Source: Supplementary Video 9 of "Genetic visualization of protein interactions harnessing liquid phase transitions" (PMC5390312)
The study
The authors build genetically encoded fluorescent tags for following protein-protein interactions in living cultured cells, and test them with interactions that can be switched by drugs or growth factors.

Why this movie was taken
It tests a single-construct version of the method meant for homo-dimerization. HEK293 cells stably express PB1-mAG1-FKBP12(F36V): the p62 PB1 domain, which can self-associate; mAG1, a monomeric green fluorescent protein; and an FKBP12 mutant whose pairing can be controlled by drugs. Green shows where the fusion protein is; there is no other marker. One panel shows a field of many cells. B/B Homodimerizer (HD, 500 nM), which pairs FKBP12(F36V), was added at 29:59; cells were washed at 180:06; B/B Washout Ligand (WL, 1 µM), which competes with HD, was added at 204:19. The printed clock is min:sec, from 00:00 to 288:20, and treatment labels such as "+ WL" appear above it. The stated interval is 10 min. No scale bar is visible in the first and last frames.

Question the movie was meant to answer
Does the amount or distribution of green fluorescence in the cells differ between the treatment periods, and if so, how, how soon and in how many cells?

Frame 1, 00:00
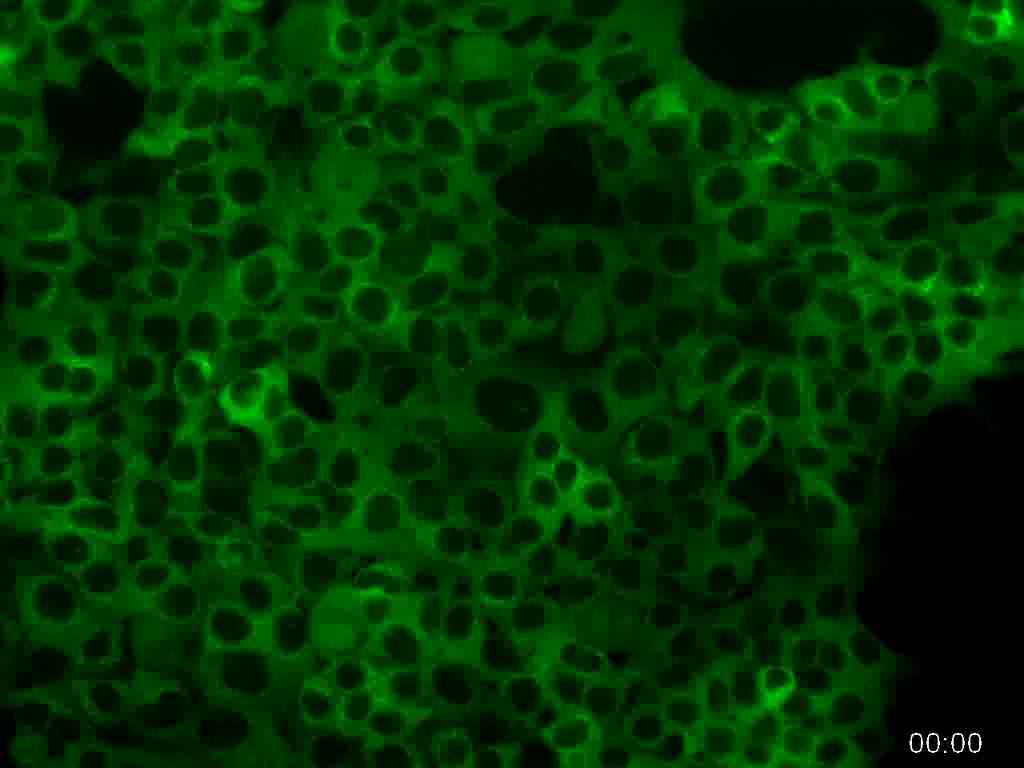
These HEK293 cells carry a fusion protein whose two ends can each make contacts. Its p62 PB1 domain can join others head to tail into chains, as known from other work, while FKBP12(F36V) should stay largely unpaired until HD, a two-headed ligand, bridges two copies. If HD links FKBP12 on neighbouring PB1 chains, the chains should become cross-linked into a network that condenses into bright puncta. mAG1 is monomeric, so it should add little cross-linking of its own. Washing and then WL, which competes for the same pocket, will test whether any such assembly can be undone.

No drug is present yet, and the protein is dispersed: mAG1 fills the cytoplasm fairly smoothly in nearly all cells of this crowded layer, without obvious large puncta. Nuclei stand out as dark ovals, so the fusion is largely kept out of them. At roughly 50 kDa a single copy would cross nuclear pores slowly, and small PB1 oligomers probably hardly at all, which fits this exclusion. A few cells glow evenly with no dark nucleus; they may be rounded mitotic cells, or cytoplasm lying above or below the nucleus. Brightness varies between cells, probably through differences in expression and cell thickness, so each cell is best compared with itself.

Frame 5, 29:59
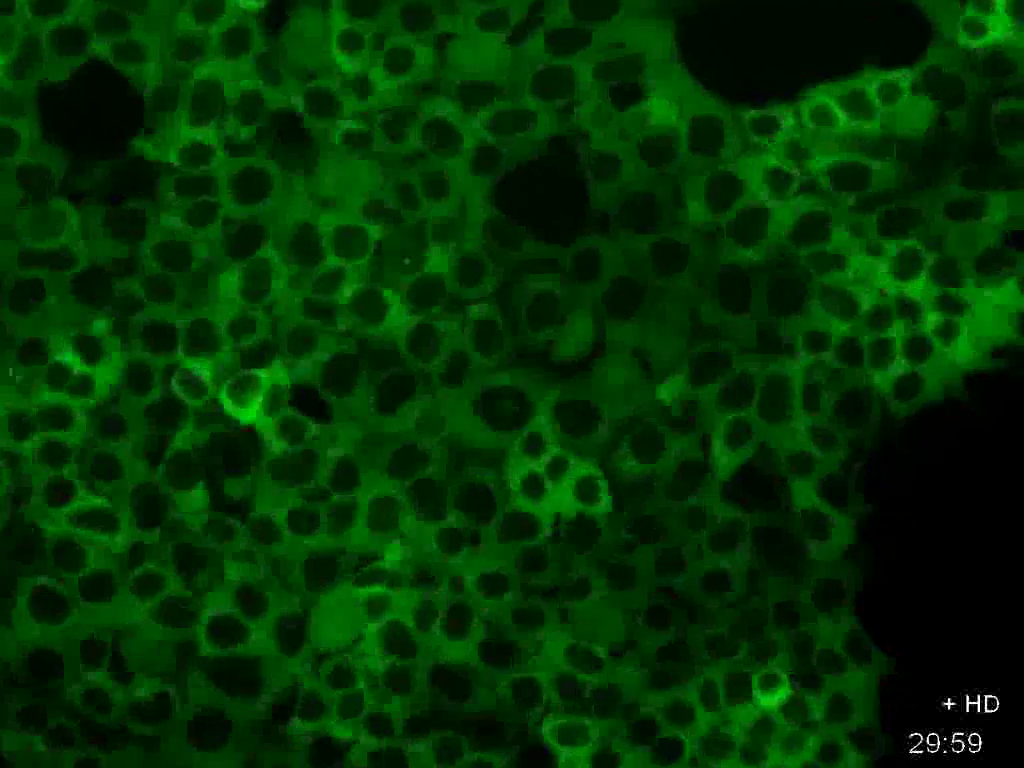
Through this half hour without drug, the fusion stays dispersed in the cytoplasm and excluded from nuclei, so PB1 self-association alone is not building visible clusters at this expression level. Small PB1 oligomers could still be present, since they would be too small to resolve and would look like smooth mAG1 signal. One tiny bright speck appears in the left-central part of the layer by about 20 min. It predates HD, so it is either a rare spontaneous aggregate or debris.

The living layer itself shifts a little: cells adjust shape and position, and the cytoplasm in the group bordering the large cell-free area looks somewhat brighter. That local change fits cells thickening or moving through the focal plane better than new protein synthesis, because most other cells hold their level.

HD is marked as added only now, and no cell shows a response yet. This drug-free period is therefore a fairly stable baseline: puncta appearing in many cells after this point could not easily be put down to ongoing spontaneous clustering.

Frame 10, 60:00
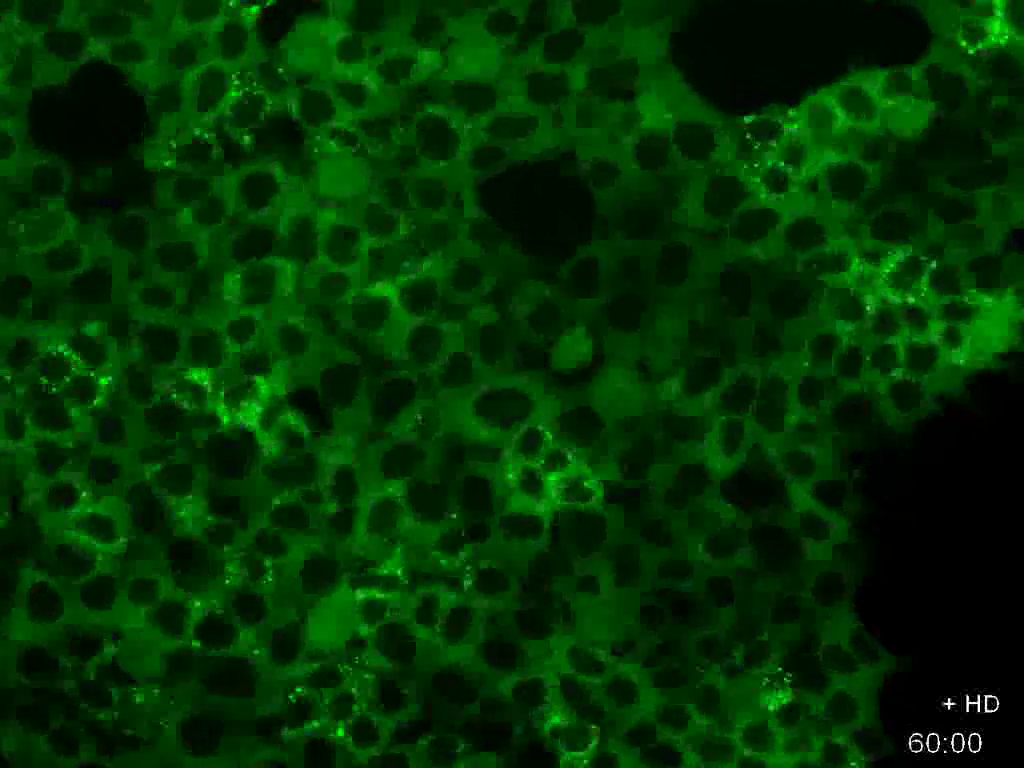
HD is now driving the fusion protein into assemblies, but only in a minority of cells. Faint specks appear in a few cells by 40:00, become more numerous by 50:00, and by 60:00 clear puncta crowd the cytoplasm around dark nuclei in scattered groups of cells. Their spread after a quiet baseline fits HD bridging FKBP12(F36V) on PB1 oligomers into a cross-linked network, with mAG1 redistributing rather than being newly made.

The gradual, uneven onset suggests a concentration threshold: HD probably enters and binds within minutes, while nucleation and growth of visible clusters take longer. Several early responders were already among the brighter cells, including the small central group and those near the right-hand gap, which supports this. Yet some bright, evenly filled cells stay smooth and some ordinary ones respond, so thickness may mask true concentration, or cells may differ in other ways. Most cells still show dispersed protein, perhaps with clusters too small to resolve.

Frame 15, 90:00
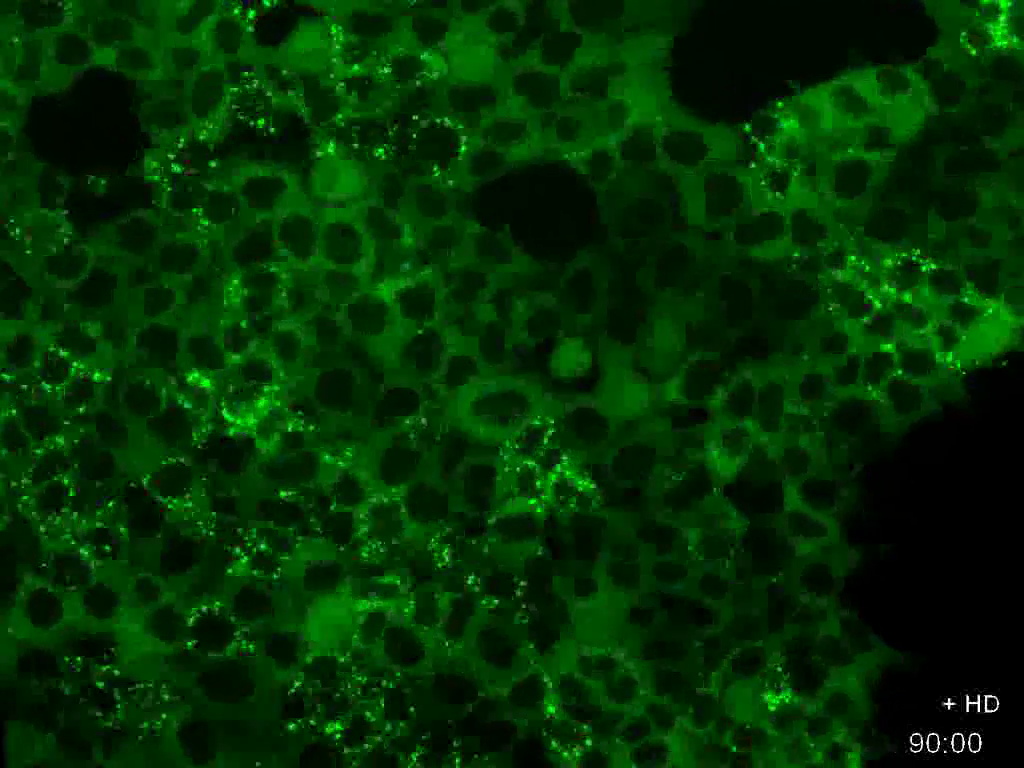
HD-driven assembly is spreading to more cells and going further within those that had already started. Between 60:00 and 90:00, cells across the left half of the layer and along its lower edge, previously smooth or sparsely speckled, fill with discrete puncta. One large cell in the upper part goes from even cytoplasm to a ring of puncta around its nucleus. In several responders, including the small central group, the cytoplasm between puncta dims as the puncta sharpen, the clearest sign yet that clusters draw on the existing dispersed fusion protein rather than on new synthesis.

Many cells, especially in the centre and right of the layer, still hold dispersed protein an hour after HD. Cells of ordinary brightness keep joining late, so a difference in nucleation time probably matters as well as concentration. Responders often lie in patches, perhaps sister cells with similar expression, although uneven drug access is not excluded. Puncta remain cytoplasmic, with nuclei still dark.

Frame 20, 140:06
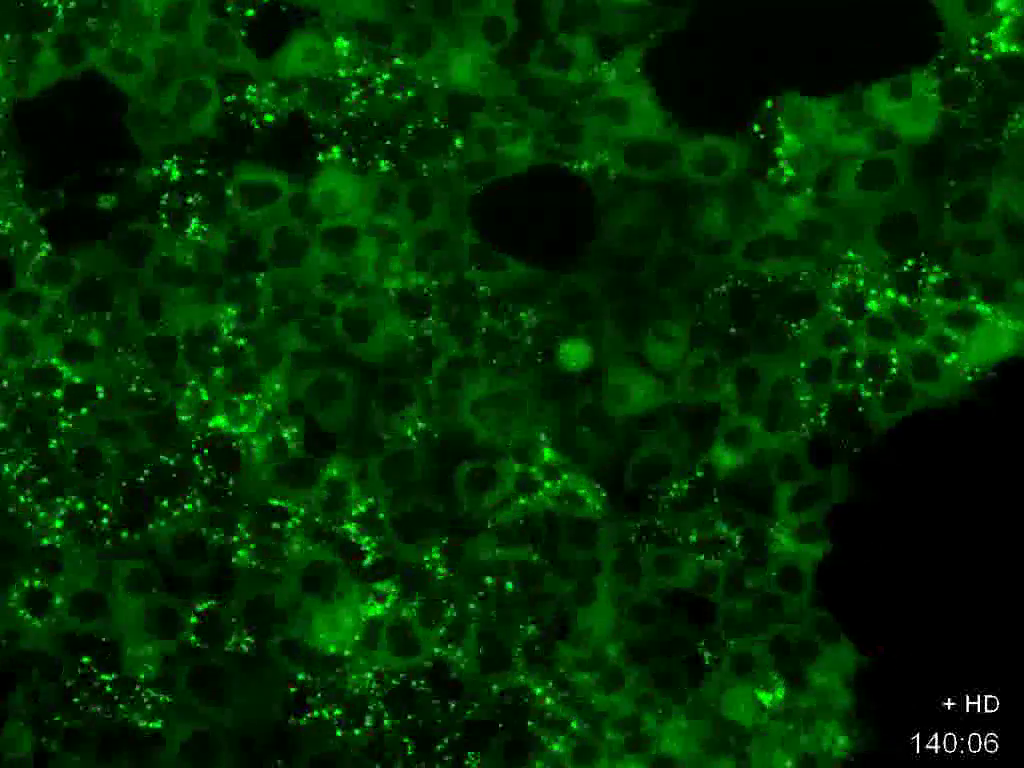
HD-driven assembly is still recruiting cells almost two hours after addition, while clusters mature in cells that responded earlier. In the left half of the layer, puncta become more numerous by 110:00, and by 140:06 they are bright, discrete spots in dim cytoplasm, so much of the dispersed fusion has probably been drawn into them. Small clusters may also be merging, but no frame falls between 110:00 and 140:06, so the steps are not seen. Focus may contribute to the dimming, because some smooth cells darken too.

Puncta now also appear in previously smooth cells right of centre, the first of them by 110:00, and beside the right-hand responding group. Smooth cells still lie directly next to punctate ones, which makes uneven drug access a weaker explanation than differences in expression or nucleation time.

The response remains incomplete: bright cells bordering the upper gap keep largely dispersed protein, and a bright, rounded cell near the centre only begins to look mottled. High mAG1 signal alone therefore does not guarantee clustering, although the earliest responders were on average brighter before HD. That rounded cell may be mitotic or unhealthy.

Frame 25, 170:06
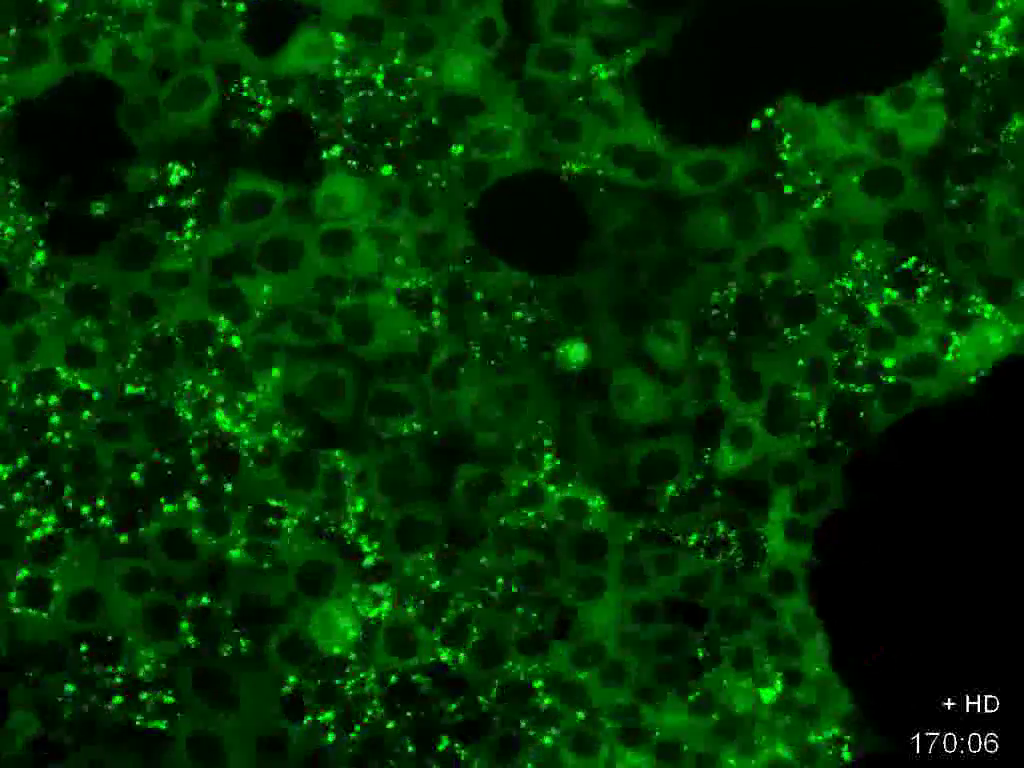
After more than two hours in HD, assembly is approaching saturation but still reaches a few more cells. Countable puncta, about 550 at 140:06, stay between roughly 600 and 690 from 150:06 on, and the area of the layer that holds them widens slightly. The group right of centre gains more definite puncta, and specks appear in cells at the lower margin of the right-hand gap. The bright rounded cell near the centre becomes clearly mottled by 150:06 and now has bright spots, so it is a late responder.

Puncta look slightly larger and more separate at 170:06, as expected if clusters fuse or take up remaining dispersed protein. The gain is small and their brightness hardly changes, so coarsening is possible rather than shown, and the 10-min interval hides any fusions.

Many smooth cells persist, especially in the upper layer and bordering the upper gap. Their cytoplasm brightens and nuclear outlines sharpen, which fits a focus shift and supports my caution about the earlier dimming. Just before the wash, the response is therefore strong but still incomplete.

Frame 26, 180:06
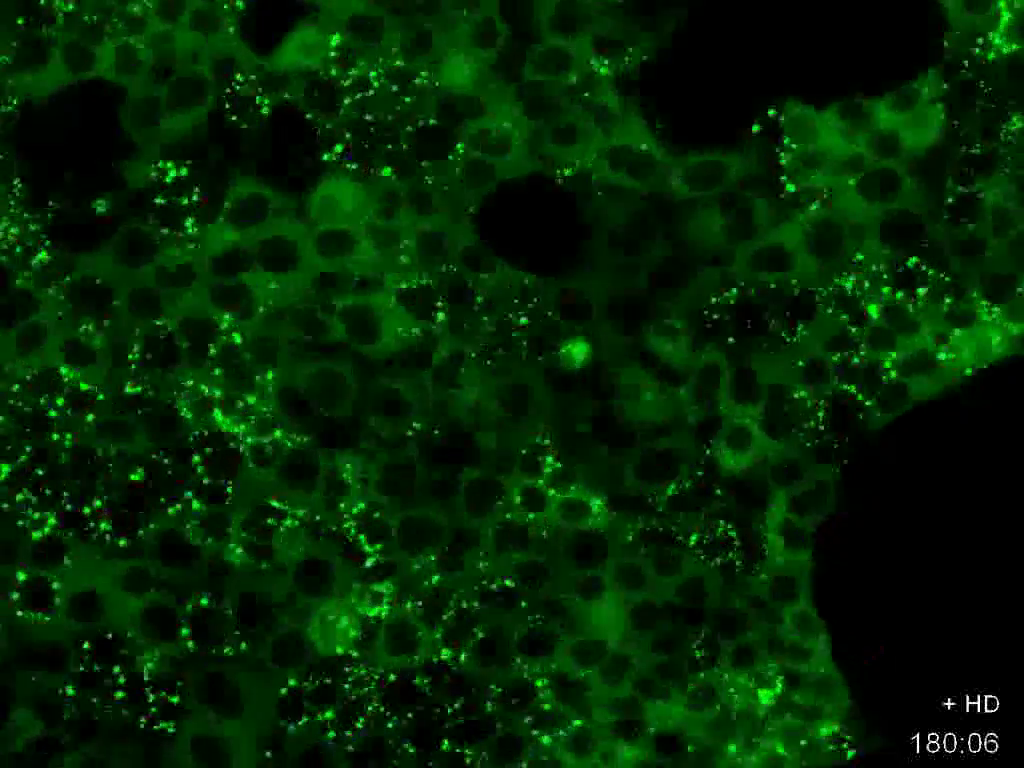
HD-driven assembly has reached a near-plateau in this last HD frame. The same cells hold puncta as ten minutes earlier, including those across the left half of the layer and the groups right of centre and beside the right-hand gap, and no clear new group has joined. The fusion in responders probably now exchanges slowly between clusters and a small dispersed pool, while smooth neighbours, such as those bordering both large gaps, still keep it dispersed and out of the nucleus after 150 min. They may lie below the concentration needed to nucleate clusters, or hold clusters too small to resolve.

Compared with smooth cells, responders have lost about 15% of their dispersed signal since before HD, while their total signal relative to smooth cells is unchanged. That is what redistribution into clusters predicts, and it argues against new synthesis.

Many puncta look slightly finer and cytoplasm dimmer, in smooth cells too, so focus is likelier than disassembly. The larger look of the puncta ten minutes earlier has gone as well, so lasting coarsening is not established. The wash is only starting, so this frame is the reference for judging reversal, not evidence of it.

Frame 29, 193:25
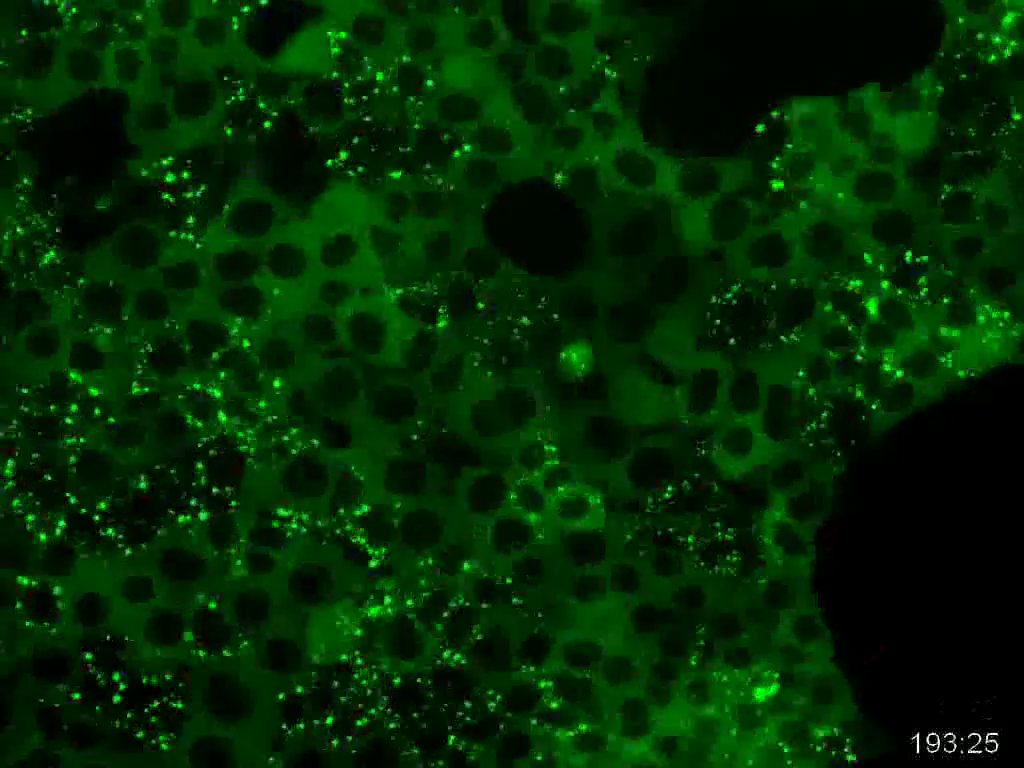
The clusters outlast removal of free HD: 13 minutes after the wash began, the same groups of cells still hold puncta, across the left half of the layer, right of centre and beside the right-hand gap. The cytoplasm between puncta in the left-hand responders stays dark, so little fusion has returned to the dispersed pool.

This fits what is known of HD-type ligands, which bind FKBP12(F36V) tightly. In a dense, multivalent network, a released HD arm would probably rebind a neighbouring FKBP12 before the drug could leave the cell, and PB1 contacts add further hold. Residual intracellular HD could also sustain the clusters.

Cytoplasm brightens and nuclear outlines sharpen in smooth cells too, which have no visible clusters to dissolve, so a focus shift around the wash is likelier than disassembly. One rounded, mottled cell at lower left of centre becomes smoother, but that alone is weak evidence of reversal. WL will test whether blocking rebinding matters.

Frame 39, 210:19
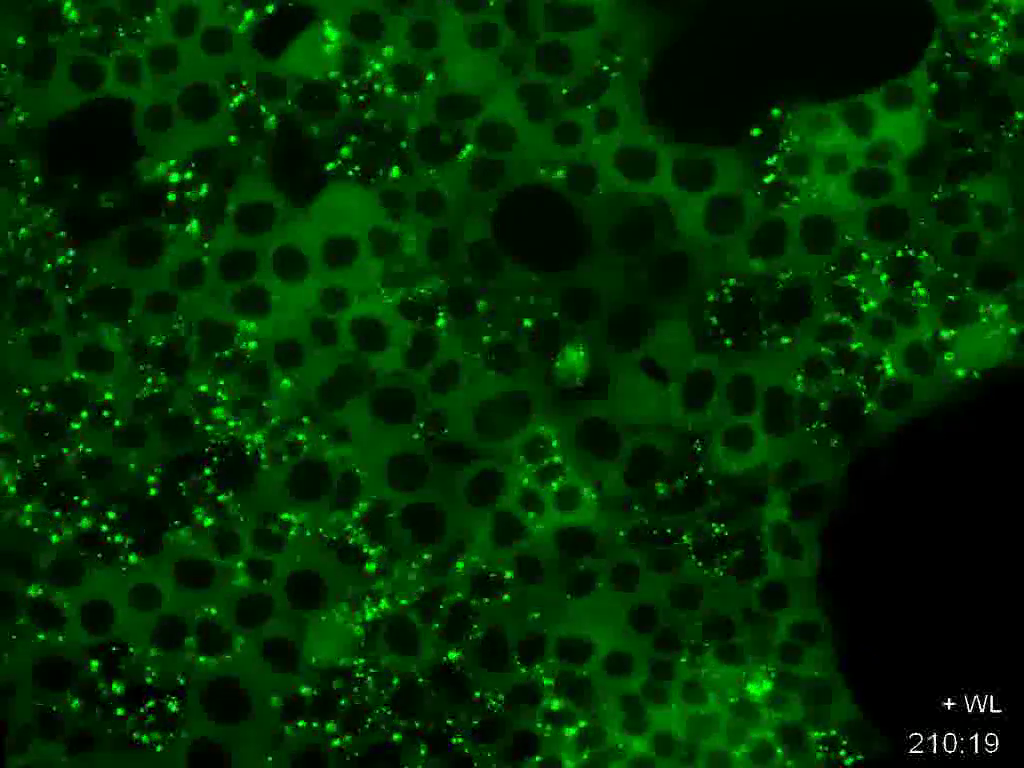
The HD-linked network is still standing six minutes after WL is added, and no loosening can yet be pinned on the drug. Puncta hold fairly steady through the wash to 201:19, so washing alone releases little fusion at first. Fine specks then thin out in the patch below the round central gap and in cells right of centre, leaving brighter, rounder puncta there and across the left half of the layer. The thinning is already under way at 204:19, as WL goes in, so it can hardly be a WL effect.

The surviving puncta look slightly larger as the count falls by about a tenth, so small clusters merging into larger ones, or a focus shift that blurs the finest specks, would fit better than dissolution. WL can occupy an FKBP12(F36V) pocket only when an HD arm lets go, so a delay would be no surprise.

The cytoplasm between puncta gains brightness among left-hand responders, but smooth cells brighten as much and their nuclear outlines sharpen. The dispersed pool in responders has therefore not visibly recovered.

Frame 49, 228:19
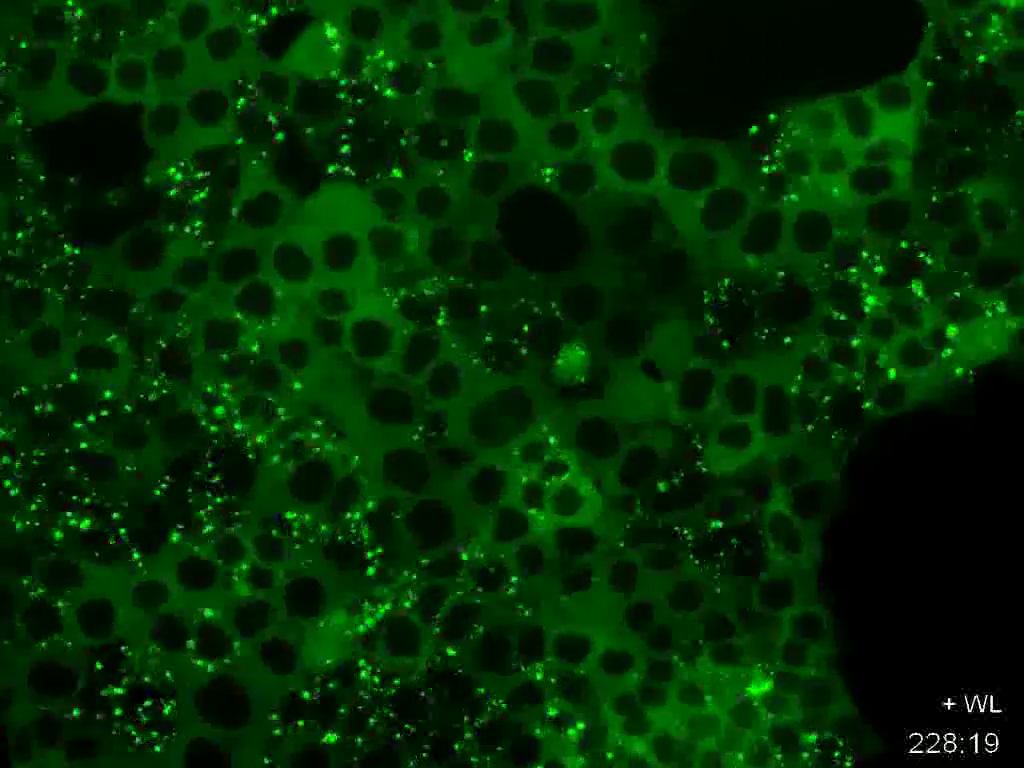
WL has not visibly dismantled the HD-linked network after 24 minutes. The same cells hold bright puncta across the left half of the layer, around nuclei in the central group and beside the right-hand gap. Cytoplasm among the densest left-hand puncta stays dark, and relative to smooth cells it is no brighter than when WL was added, so little fusion has rejoined the dispersed pool. Countable puncta have drifted down by about a fifth since 201:19, from merging, focus or slow loss.

The patch below the round central gap, sparse at 210:19, is clearly speckled again by 222:19, which supports focus as the cause of that thinning. The group lower right of centre instead keeps losing fine specks.

Persistence is plausible because WL can only occupy pockets that HD has already vacated. Tight HD binding would make this slow, and a multivalent cluster could lose many bridges before falling apart. PB1 scaffolding alone is a weaker explanation: in this study's other movies, competitors dissolve PB1-based puncta within about 2 min (nutlin-3 on p53/MDM2) to 10 min (AT-406 on Smac/XIAP). Slow WL entry or clusters matured into a less reversible state would look the same so far.

